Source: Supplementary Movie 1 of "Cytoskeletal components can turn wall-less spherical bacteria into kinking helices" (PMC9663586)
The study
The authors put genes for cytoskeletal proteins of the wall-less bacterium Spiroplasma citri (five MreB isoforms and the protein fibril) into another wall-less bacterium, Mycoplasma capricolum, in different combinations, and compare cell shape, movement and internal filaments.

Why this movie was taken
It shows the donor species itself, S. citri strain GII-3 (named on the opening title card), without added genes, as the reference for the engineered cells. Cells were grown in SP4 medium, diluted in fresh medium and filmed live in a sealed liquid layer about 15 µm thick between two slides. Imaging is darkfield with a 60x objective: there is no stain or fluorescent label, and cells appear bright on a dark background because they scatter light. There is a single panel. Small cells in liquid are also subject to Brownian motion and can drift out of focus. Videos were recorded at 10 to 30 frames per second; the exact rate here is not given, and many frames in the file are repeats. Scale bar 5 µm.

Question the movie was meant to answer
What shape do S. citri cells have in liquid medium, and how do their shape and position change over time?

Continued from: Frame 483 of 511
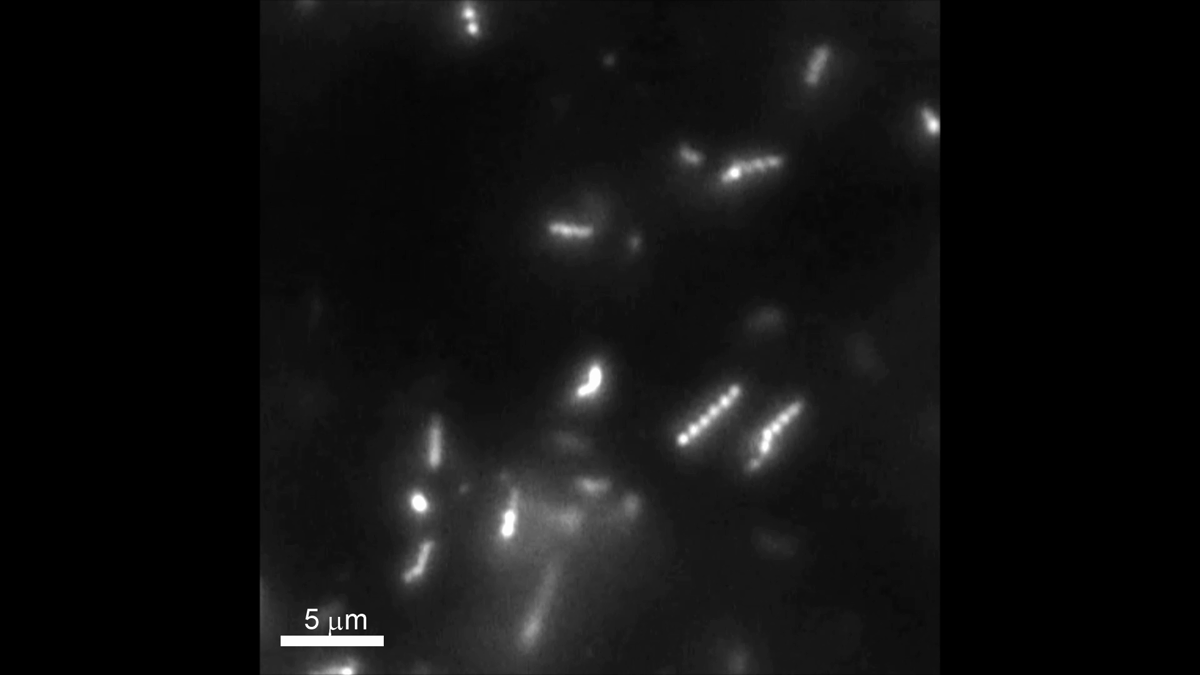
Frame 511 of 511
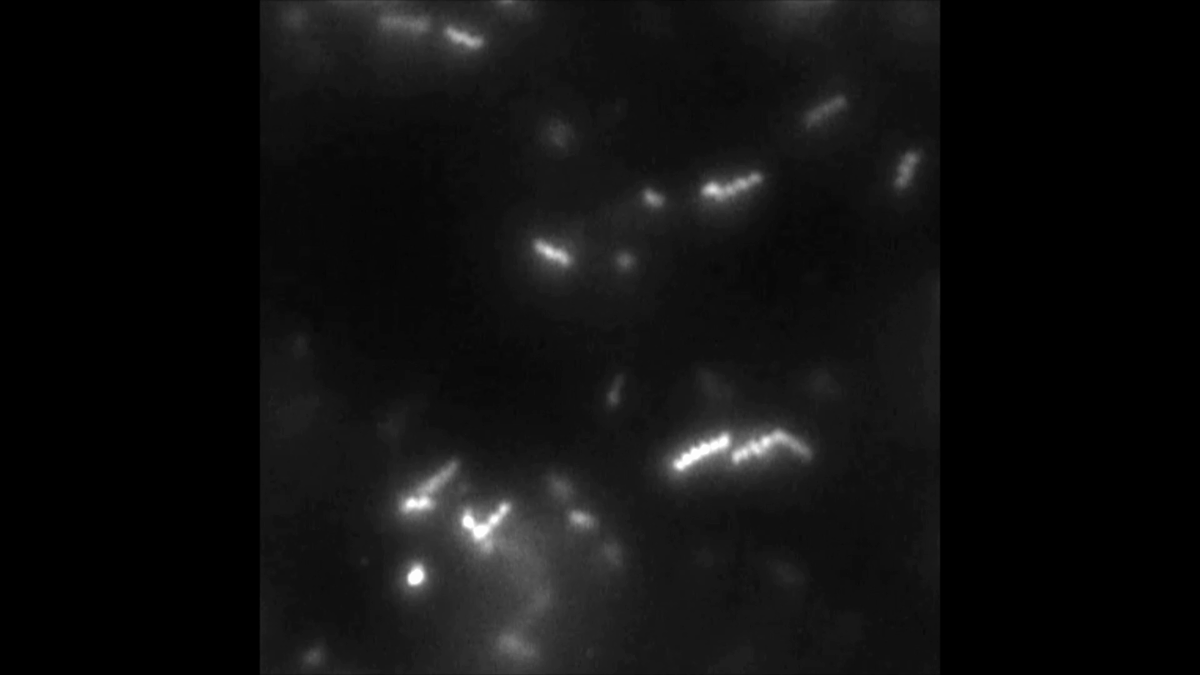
The paired S. citri helices give the nearest thing yet to a kink moving along a body. The inner cell, at first an evenly beaded rod, bends near its lower end; the bend then shows just above mid-body, drops back below it, climbs past mid-body again as a softer arc and disappears. Handedness switching that moves along the MreB–fibril ribbon could look like this, but the step back means that it is not one smooth passage, and rolling is not excluded. Its partner's foot gives way to corners farther in, with a step back, ending as a bend beyond mid-body. The two finish nearly end to end but separate.

The lone helix loses and regains a foot at the same end, supporting a preferred switching site. The central cell's L opens and arches the opposite way, then it refolds and ends as a bright V. Cells again shift about 1–3 µm, mostly in the shared direction.

Overall, wild-type S. citri keeps its helix while bending reversibly, probably by internal switching, but this movie does not show sustained directed swimming.

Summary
S. citri has no wall, so an internal scaffold must hold its helix; other work points to a ribbon of fibril and MreB. Times are frame numbers because the exact recording rate is unknown; the 208 distinct images would span about 7–21 s at the 10–30 per second used. At frame 63, cells in free liquid were already thin and coiled, with many 2–5 µm long and turns about 0.7 µm apart. From frames 89 to 511 they repeatedly bowed, hooked, folded into V or L shapes and straightened, keeping the coil. Cells differed: the rightmost helix (frames 67–232) was bent by more than 30° in about half of its images, the lone helix of similar length in about 4%. Neighbours bent out of step (frames 63–164), which suggests switching inside each cell. Most bends lasted only one or two images. The best kink candidates were the opening U (frames 321–341), two-cornered shapes (frames 436 and 445) and a bend that moved up a cell with one step back (frames 491–504). Clumps loosened by frame 321, and crossed cells separated by frame 427. From the first interval onward cells also drifted in one shared direction, roughly 1.3 µm per ten images.

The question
The movie answers the question partly. Shape is clear: wild-type S. citri cells are helical in liquid, with beaded turns visible at frames 153, 341 and 511. Shape change is also clear: the central helix went from a rod of about 3.5 µm to a U spanning about 2 µm by frame 321, more than rolling alone explains. Active bending is probable: a helical Mycoplasma cell labelled non-kinking in the study's second movie was bent by more than 30° in only 2–3% of images, although its stiffness may differ. Travelling kinks remain unproven, because handedness is not visible and bend positions mostly jumped between images. For position, 57 of 59 tracked cells moved the same way whatever their angle, and dimmer cells moved faster, so depth-dependent flow plus Brownian motion explains most travel. Published work on this strain also found that Brownian motion nearly masks swimming without added viscosity (PMC6244147), so weak propulsion here is not excluded.

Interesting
First, strong bends favoured one part of the cell: in the rightmost helix about three quarters lay in the lower half (frames 67–316), to either side of the axis. Switching may start at one end, as reported for the tapered pole (PMC8432965), or that end may be softer. I am fairly confident of the bias, less of the cause. Curvature tracking at high speed with the poles marked would test this.

Second, flexing varied between cells of equal length, such as the rightmost and lone helices. Published S. citri speeds also vary widely between cells and do not depend on length (PMC6244147). Cells may differ in energy or MreB activity, or the quiet one may bend out of view. Confidence is moderate for the difference. Repeating this with energy depletion would help.

Third, two helices stayed close after uncrossing, touching and parting until nearly end to end (frames 341–511). Weak adhesion, being carried by the same flow, or chance could explain this. Confidence is low; adhesin mutants would help.

